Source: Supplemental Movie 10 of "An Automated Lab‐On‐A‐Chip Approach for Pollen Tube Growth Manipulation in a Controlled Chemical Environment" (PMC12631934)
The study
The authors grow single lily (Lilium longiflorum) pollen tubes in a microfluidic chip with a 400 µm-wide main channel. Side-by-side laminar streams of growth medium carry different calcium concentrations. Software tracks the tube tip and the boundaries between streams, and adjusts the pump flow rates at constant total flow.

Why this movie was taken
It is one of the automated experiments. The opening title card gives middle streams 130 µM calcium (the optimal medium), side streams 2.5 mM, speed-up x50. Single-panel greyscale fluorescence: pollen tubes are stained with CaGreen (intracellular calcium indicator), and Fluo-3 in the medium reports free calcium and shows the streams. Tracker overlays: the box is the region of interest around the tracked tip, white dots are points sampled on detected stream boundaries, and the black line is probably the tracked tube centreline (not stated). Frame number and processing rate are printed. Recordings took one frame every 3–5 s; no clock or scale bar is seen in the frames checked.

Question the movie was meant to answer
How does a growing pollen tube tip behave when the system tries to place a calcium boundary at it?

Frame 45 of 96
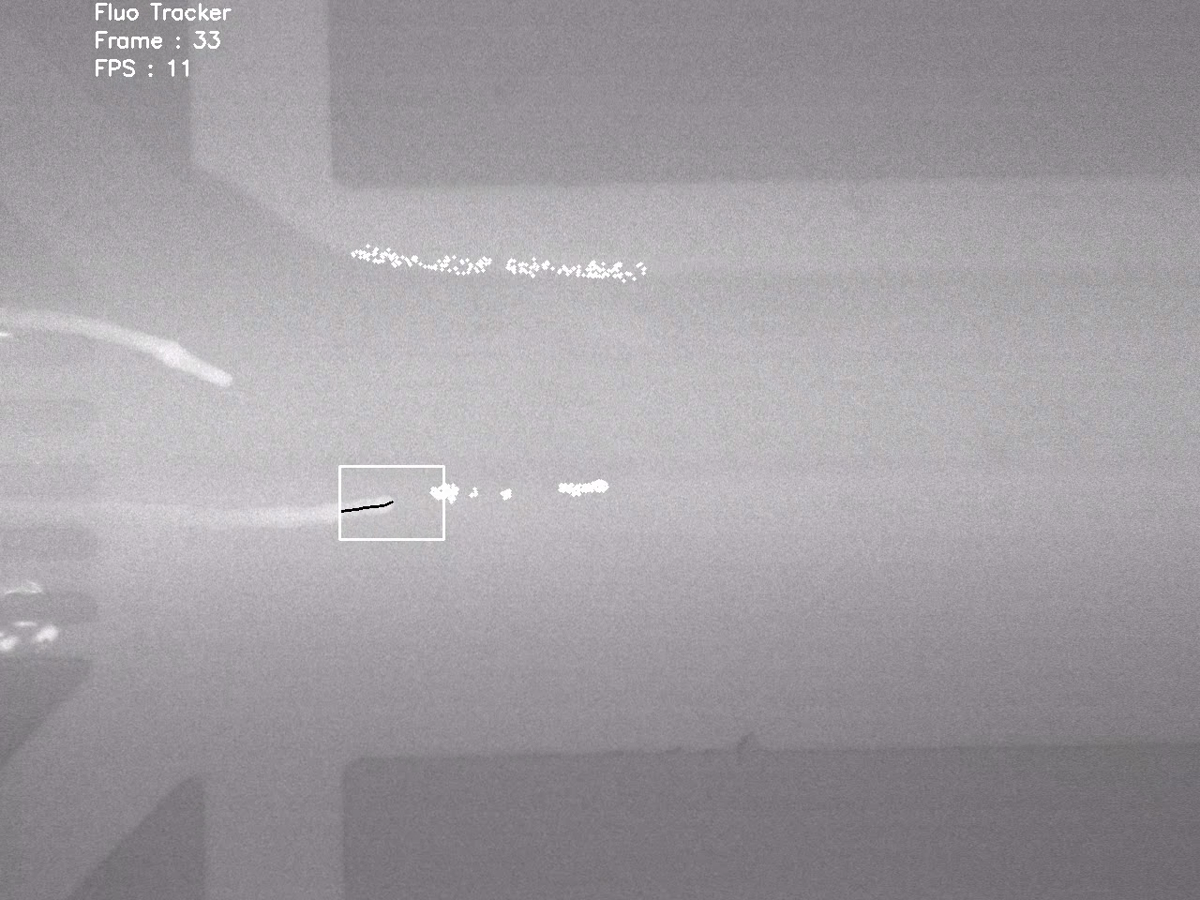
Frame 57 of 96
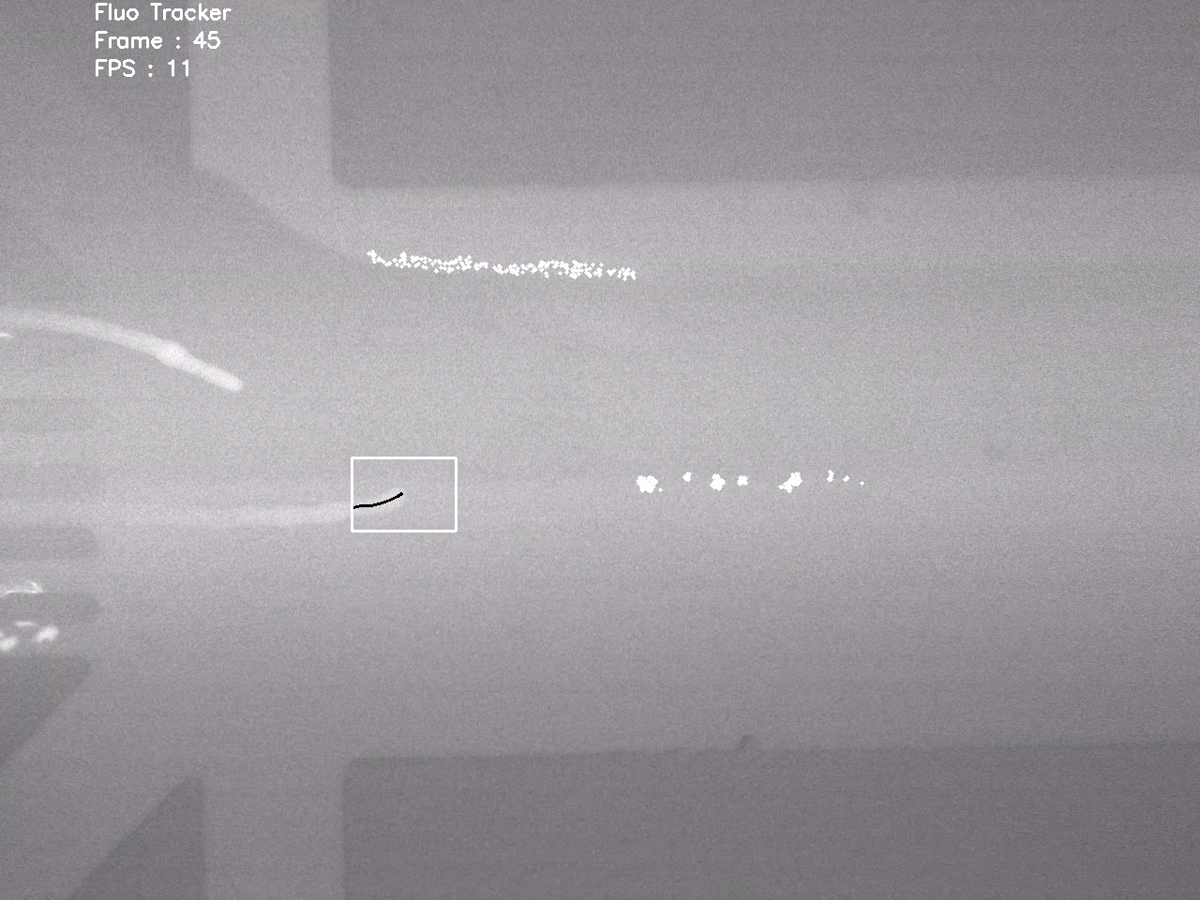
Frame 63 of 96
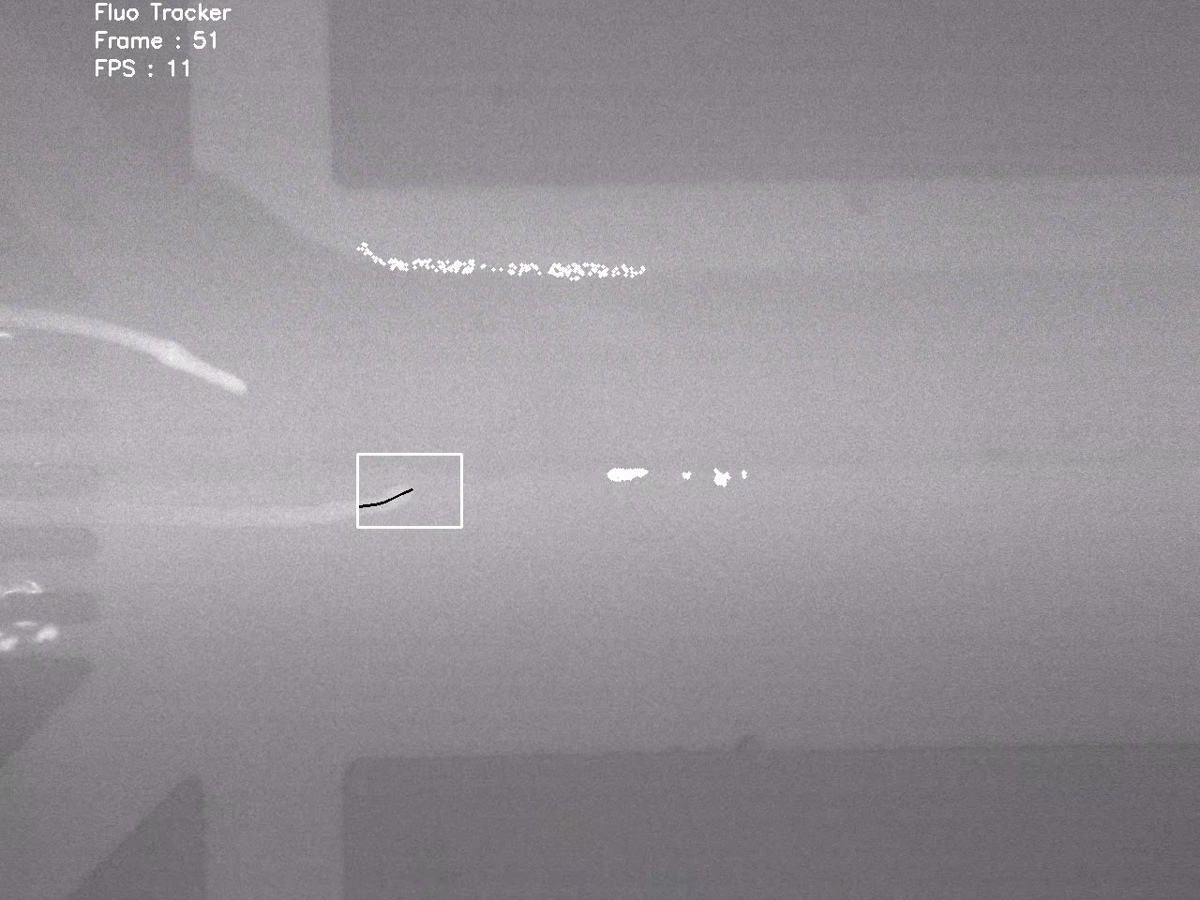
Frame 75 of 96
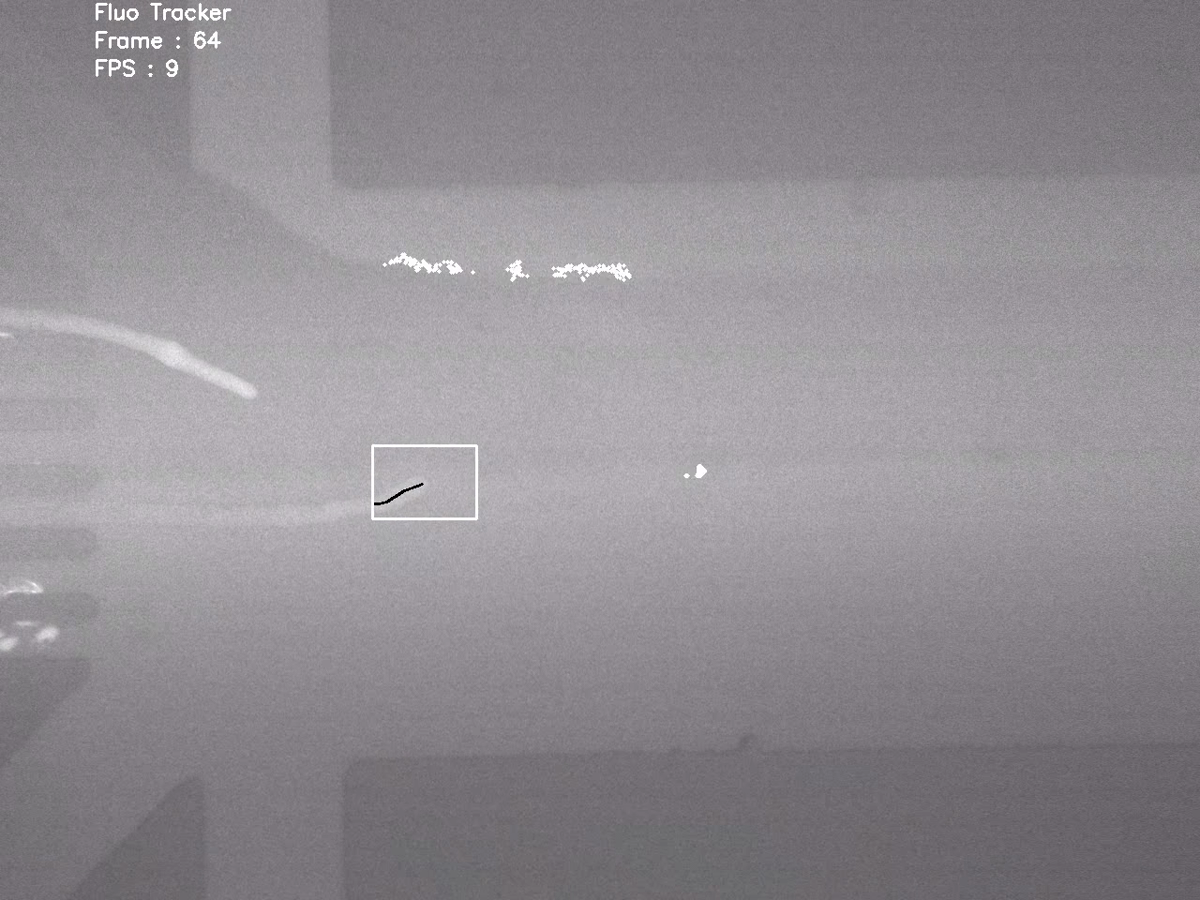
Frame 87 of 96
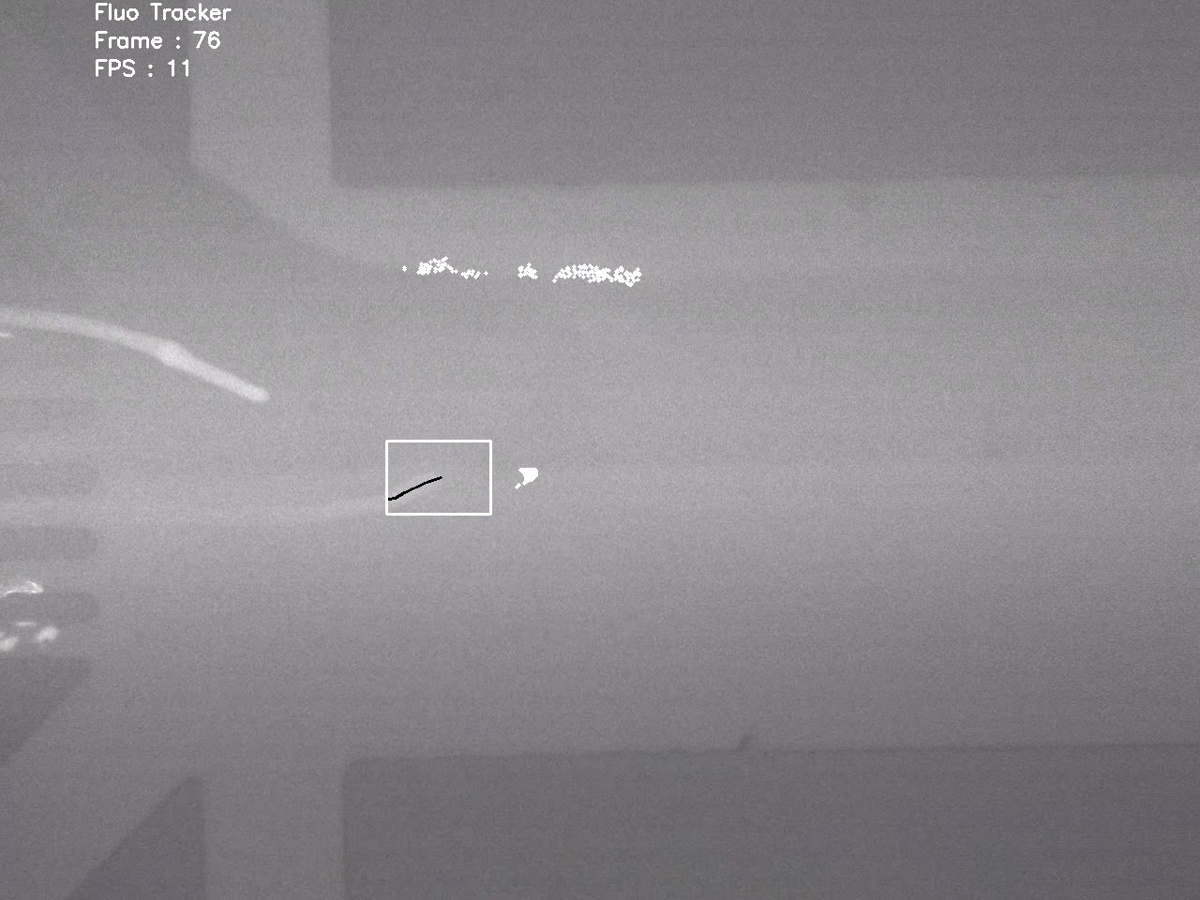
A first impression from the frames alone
The tip bends once toward the middle stream after the calcium boundary crosses it, then holds its heading beside the boundary. Seen: the terminal slant stays near 8–9° while the boundary approaches and crosses. It rises to about 25° by around frames 60–63 and stays within jitter to the end. The curve is left in the shank behind the tracker box, so it is real wall geometry and not only tracker output. Established: tubes reorient by relocating vesicle fusion and wall yielding at the apex. Inference: a one-step turn with a plateau suggests a brief or adapting response, or a new polar axis, because simple continuous gradient following should keep turning while the flank difference remains. Spontaneous wandering stays possible with a single tube and a pre-existing slant in the same direction.

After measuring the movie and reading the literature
Pollen tube turns once, then grows straight
One growing lily pollen tube bends by about 15–20 degrees away from high calcium and then keeps its heading for a few minutes although the calcium boundary stays beside its tip; the authors already plot this same turn in their Figure 5.

What cannot be tested comes first. There is no equal-calcium movie, no apical marker and only one tube at this dose under automatic control, so neither cause nor mechanism is settled here.

What is seen: a lily pollen tube beside a calcium boundary changes heading once. Its apical slant is about 7° until frame 44, rises 1.4° per frame over frames 45–58, and then stays at 22–27°. It is not a perfect hold: after the peak it drifts back by about 0.1° per frame, and only frames 70–96 are flat within error. The curve is visible in raw fluorescence outside the tracker box; the older shank does not rotate and extension continues. The bend is therefore real growth curvature, and the first reader's observation stands, with the apical plateau reached a few frames earlier than stated.

The boundary reached tip level at frame 38 and afterwards lay 5–12 px on average on the middle-stream side, leaving the tip slightly inside high calcium. Its fluorescence step is still visible in frames 60–90, but calcium at the two flanks cannot be calibrated.

Calcium avoidance is the likely cause. The turn is away from the 2.5 mM side, its sign reverses in Movie 9, and the authors state that 0 of 14 control tubes turned. This rests partly on their word, and about 30% of tubes do not turn near this dose.

The plateau does not establish adaptation or a new axis. It spans about two tube diameters, and pollen tubes grow straight by default, with persistence length near 1 mm in Arabidopsis. Of three automated tubes, two hold a heading (this one; Movie 9 for frames 53–100) and one, Movie 11, turns about 63° over most of its record, with a pause drawn in Fig 5d that is weak in my trace. Movie 9 later turns again by 10–15°, but high calcium had then receded about 18 px from the tip, which speaks against restart by renewed exposure. Turn rate did not track boundary penetration at short lags in any of the three; the negative long-lag correlation in this movie comes from one slow event among 15 tests.

The finding is in the source paper. Fig 5a shows this movie and Fig 5c plots this tube's initial heading, turn and flat final heading; Figs 2d, 4d, S11 and S13 show related holds and repeated turns. Only the reason for stopping is unaddressed in what I read. Longer holds with imposed boundary steps, equal-calcium controls and an apical ROP marker would be needed.

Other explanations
(1) Spontaneous wandering in the lucky direction, about 15%: against, flat for 24 frames then 1.4°/frame, and flat control traces in Fig S13a–c; not excluded for one tube. (2) Passive deflection by shifted streams, about 7%: against, shank does not rotate and the curve stays in the wall, and controls with altered flow ratios did not turn. (3) Tracker artefact, about 3%: against, curve seen in raw fluorescence. For the plateau alone: adaptation or a reset axis (about 30%); weakened effective flank difference through tip position, tube angle or a blurred interface (about 30%), since Fig 3f simulates a steep fall within tens of µm; too short a record, about 30 µm or two diameters of growth, to see slow turning or a second step (about 40%).

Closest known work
PMC12631934 (opened) is nearest: same tube, same turn and plateau, plotted. Left as new: only the unanswered question of why turning stops. PMC5698331 (passages opened): Arabidopsis tubes reorient to LURE beads after active ROP1 shifts; same principle, different species and an attractant, no boundary held at the tip. PMC2844068 (passages opened): gradient-biased turning near ovules and persistence length about 1 mm, so straight growth over tens of µm is default; different species, cue and 20-min sampling. PMC6404937 and PMC5158026 (abstract openings only): microfluidic chemotropism and guidance devices; no such turn-and-hold seen there.

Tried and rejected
Restart of turning by renewed calcium exposure: came out against (Movie 9, boundary on the high-calcium side by about 18 px in frames 103–117). Dose-following at lags 0–20 frames: not supported. Calibrating flank calcium from Fluo-3: only 1–2% difference under uneven light, so unusable beyond showing that the step persists. Rigid rotation and growth arrest: rejected. Movie 4's swing back as relaxation at 2.5 mM: dropped, because a second interface is brought in from the other side at about that time. 'Bends only after crossing' is weak in detail: the paper simulates a flank difference within ±30 µm and the 25 px window delays onset.

